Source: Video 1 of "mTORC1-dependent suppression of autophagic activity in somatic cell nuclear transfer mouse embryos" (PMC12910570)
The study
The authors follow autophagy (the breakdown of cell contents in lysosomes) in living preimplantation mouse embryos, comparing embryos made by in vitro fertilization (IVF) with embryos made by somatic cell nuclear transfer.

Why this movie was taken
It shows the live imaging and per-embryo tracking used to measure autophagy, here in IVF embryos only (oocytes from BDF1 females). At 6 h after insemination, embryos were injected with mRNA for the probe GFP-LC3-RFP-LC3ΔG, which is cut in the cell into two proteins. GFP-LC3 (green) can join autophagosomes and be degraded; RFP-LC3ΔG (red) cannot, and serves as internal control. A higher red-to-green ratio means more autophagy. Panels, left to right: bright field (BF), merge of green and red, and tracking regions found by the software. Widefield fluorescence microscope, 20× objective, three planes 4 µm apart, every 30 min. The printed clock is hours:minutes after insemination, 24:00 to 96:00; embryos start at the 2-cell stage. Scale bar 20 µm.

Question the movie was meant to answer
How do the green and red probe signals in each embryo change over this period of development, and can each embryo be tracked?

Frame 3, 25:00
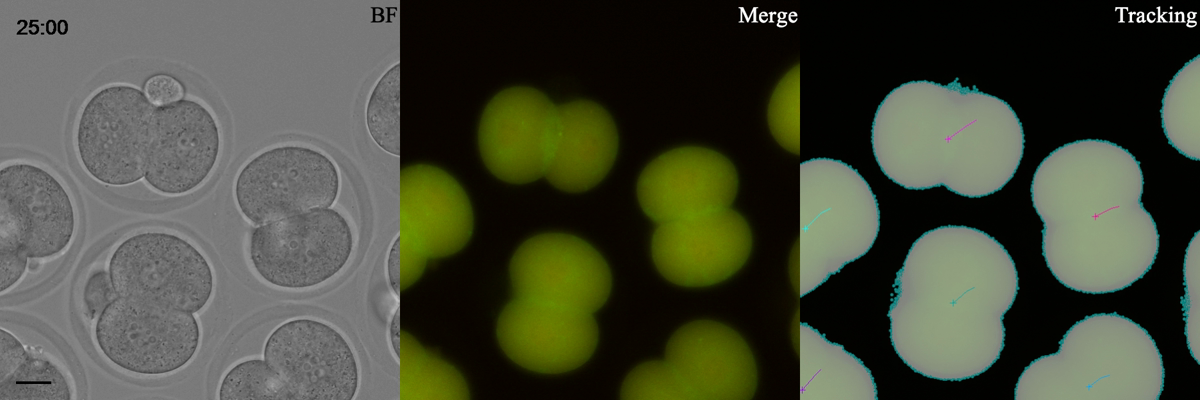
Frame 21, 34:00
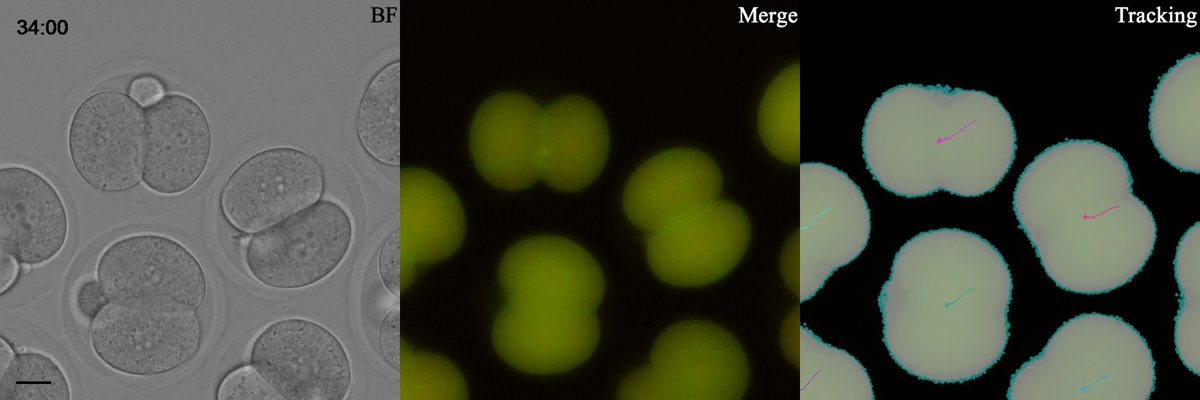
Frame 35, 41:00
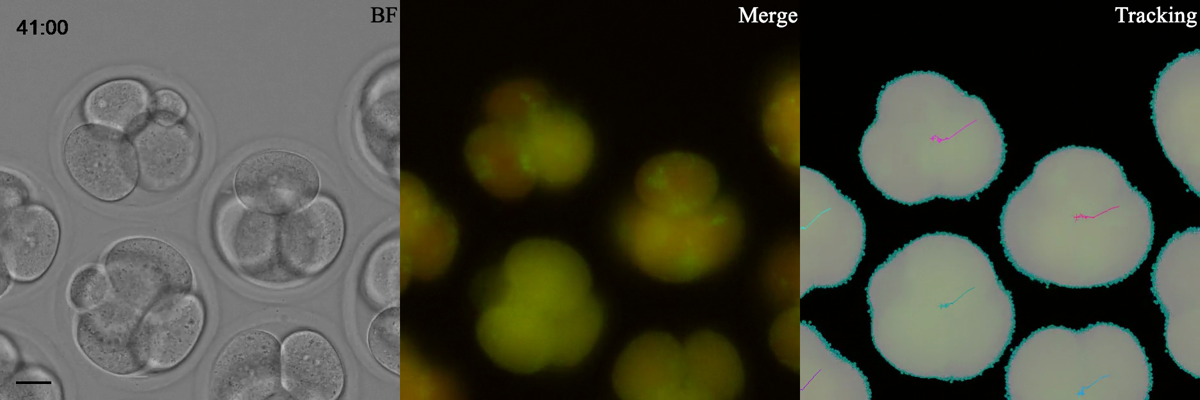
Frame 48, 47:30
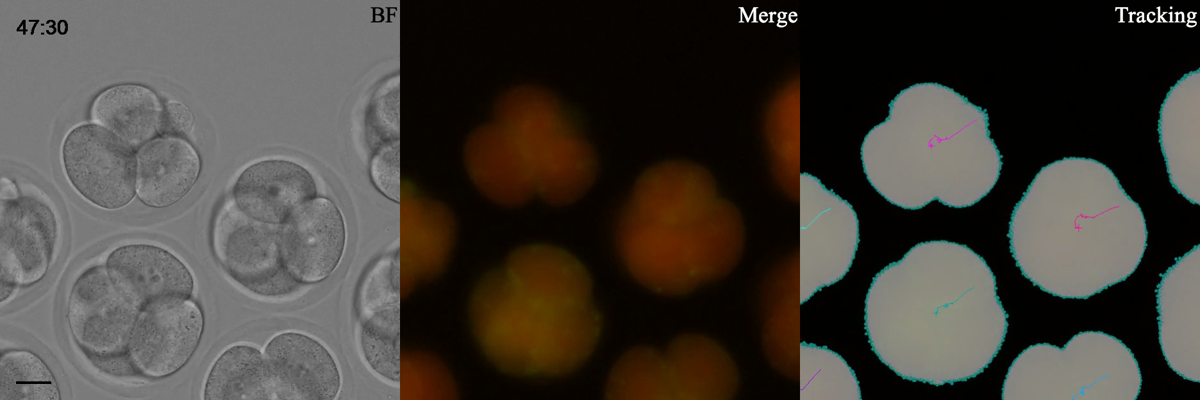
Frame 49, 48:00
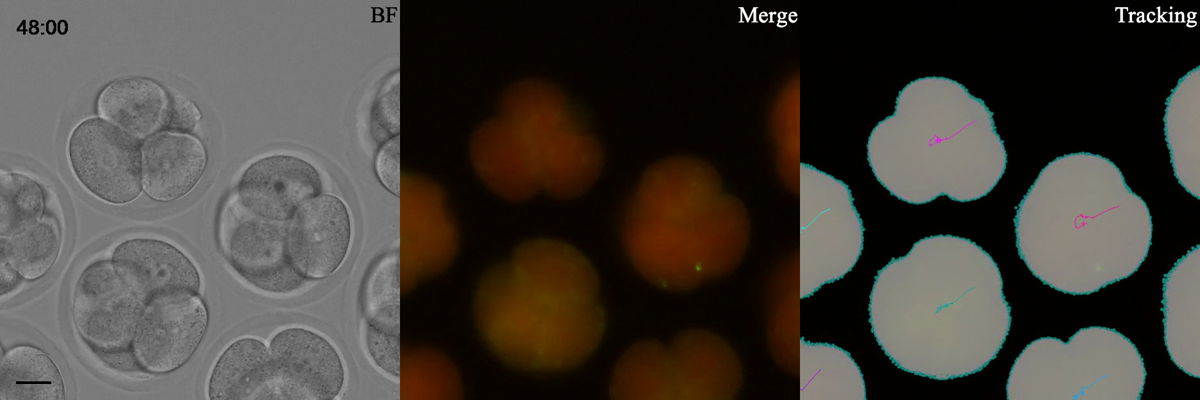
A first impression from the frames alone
GFP-LC3 loss starts cell by cell, staggered like the mitoses inside one embryo. Frames: the first blastomere divides by 38:00 and the second near 39:30. The first pair shifts toward RFP-LC3ΔG from about 39:30. The second pair stays GFP-rich until about 41:00, so both cell types sit side by side at 40:00-42:30. The delay after division is about 1.5 h in both pairs. Established: the probe reads autophagic loss of GFP-LC3, and autophagy is repressed in mitosis in cultured cells. Inference: autophagic flux may be switched on by a cell-autonomous timer started by mitotic exit, not by embryo age or a shared medium cue. Uniform bleaching cannot produce this mosaic. An embryo-average ratio would hide it.

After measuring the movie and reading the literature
Sister cells start recycling at different times
In 2 of 4 mouse embryos that could be compared, the two cells born first lost a green self-digestion marker about two hours before the two born later, so one embryo briefly held cells of two colours; whether division is the trigger was not tested.

What could not be tested comes first: no movie delays a division, blocks autophagy or marks nuclei. Timing can be seen; cause cannot.

A fertilized mouse embryo begins heavy autophagy around the 4-cell stage. The paper measures this as one number per embryo, with a probe whose green half is degraded and whose red half stays. Do the cells of one embryo start together?

In the uppermost embryo of Video 1 they do not. One blastomere divides by 38:00, its sister at about 39:30. Daughters of the first begin losing green at about 39.4 h, those of the second at 40.8 h. Two colours sit side by side: the ratio is equal at 39:30, differs 1.65-fold at 42:30, then converges. Red is steady while green falls. Bleaching, dilution and unequal injection do not explain this. In Video 2's IVF embryo, sisters divide at 38:00 and 40:30 and start at 40.2 and 41.9 h.

The count is modest. The stagger is clear in 2 of 4 embryos with both lineages measurable. In a third, division gap and offset are both near one frame. In the fourth, fits give 0.6-1.0 h but thresholds give none, despite a 1.5 h division gap; its cells overlap, so blur or true synchrony may be the reason. Over 12 traces in 7 embryos onset follows division by 1.8 h on average, but the correlation runs from 0.26 to 0.96 with the definition of onset. In 8 of 8 cells of the whole IVF embryos the ratio was near baseline (0.95-1.09) just before division.

So a shared clock or medium cue cannot be the only control in the two clear embryos. A timer started by mitotic exit is only partly supported. Lags vary. The ratio is flat long before mitosis, so this is not simply recovery from the mitotic block known in cultured cells. The one cloned embryo divides at 30:30, yet its ratio creeps up slowly and gathers pace near 40 h, so division was not sufficient there. An equally good reading is that a blastomere ahead in its programme both divides and switches first; autophagy genes rise over the same interval.

All five figures and Fig S1 align nothing to division, and the text never mentions blastomeres or mitosis. Ten searches found stage-level, embryo-level or cell-line work. The nearest opened paper is the source itself; what remains new is the within-embryo stagger. Next: delay one blastomere's division under confocal imaging, with and without bafilomycin, and realign the authors' 35 IVF embryos to each division.

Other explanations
The first two refine the best explanation and are not exclusive of it.
1. Mitotic exit itself starts a timer: about 20%. For: equal lags in the clearest embryo. Against: ratio flat through the long 2-cell interphase, so not just recovery from a mitotic pause; variable lags; SCNT delay (1 embryo).
2. Common cause: the blastomere that is ahead (genome activation, autophagy genes, lysosomes) both divides and switches first: about 40%. For: most autophagy genes rise from 2- to 4-cell in IVF (Fig 3B); SCNT uncoupling. The movies cannot separate 1 from 2.
3. Embryo-age clock or medium cue as sole control: about 10%. For: bottom embryo thresholds, SCNT acceleration near 40 h. Against: it cannot make the mosaic of the top and Video 2 embryos.
4. Optical mixing and focus: about 10% for the top embryo, likely important in the right and bottom embryos, where cells overlap. It would blur real staggers rather than create low green with unchanged red in a separate cell.
5. Bleaching, unequal mRNA, dilution: under 5%. Baselines equal (0.90, 0.92); division does not change a ratio.
6. Probe translation masking earlier flux in the 2-cell stage: about 15%. Red is nearly flat, but synthesis could balance bleaching; LC3 puncta are already raised in fixed late 2-cell embryos (Fig 1C).

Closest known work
Nearest: PMC12910570 (source, opened): same probe, same onset at 4-cell, embryo averages only. Left as new: the within-embryo stagger and its relation to each blastomere's division.
PMC7138195 (opened): autophagosome synthesis is repressed from mitotic onset via CDK1 and restored once division is complete. Same link to division; cultured cells, and there interphase autophagy is active before mitosis, whereas here the probe ratio is flat beforehand.
PMC7282624 (passages read): CDK1 phosphorylates ULK1-ATG13 and is said to promote mitotic autophagy, the opposite sign; cell lines.
PMC11913445 (passages read): lysosomal acidification rises from 2- to 4-cell in mouse; cites Tsukamoto 2008 and 2014 for stage-level and embryo-level autophagic activity. Those originals were not readable here, so a per-cell remark in them is not excluded.
PMC11864692 and PMC8231133 (passages read): reviews; no per-blastomere timing found.
PMC12685296 (abstract only): asynchronous polarization of 8-cell blastomeres; same kind of asynchrony, other process.

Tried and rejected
- Fixed 1.5 h delay for all cells: rejected.
- Stagger in every embryo: not supported; the bottom embryo has none by threshold (0.04, -0.01, 0.03, -0.6 h) though fits give 0.6-1.0 h.
- r = 0.96 as strong proof: weakened to 0.38-0.92 by other fit settings, 0.26-0.72 by threshold.
- 1.1x threshold in Video 2: crossed before division in the later IVF cell (38.1 h against 40.5 h) and reverses the order; attributed to slow baseline drift of 0.02-0.03 per h, but it is a measurement against.
- ROI movement: excluded with fixed ROIs; saturation and repeated frames not found in what was tested.
- SCNT neighbours staying yellow (R/G 0.64-1.16): not used, cut off and apparently arrested.
- Edge embryo in the Video 2 IVF panel that reddens early: division not visible, not usable either way.
- Right embryo as an independent repeat: division gap is one frame, so it says little.

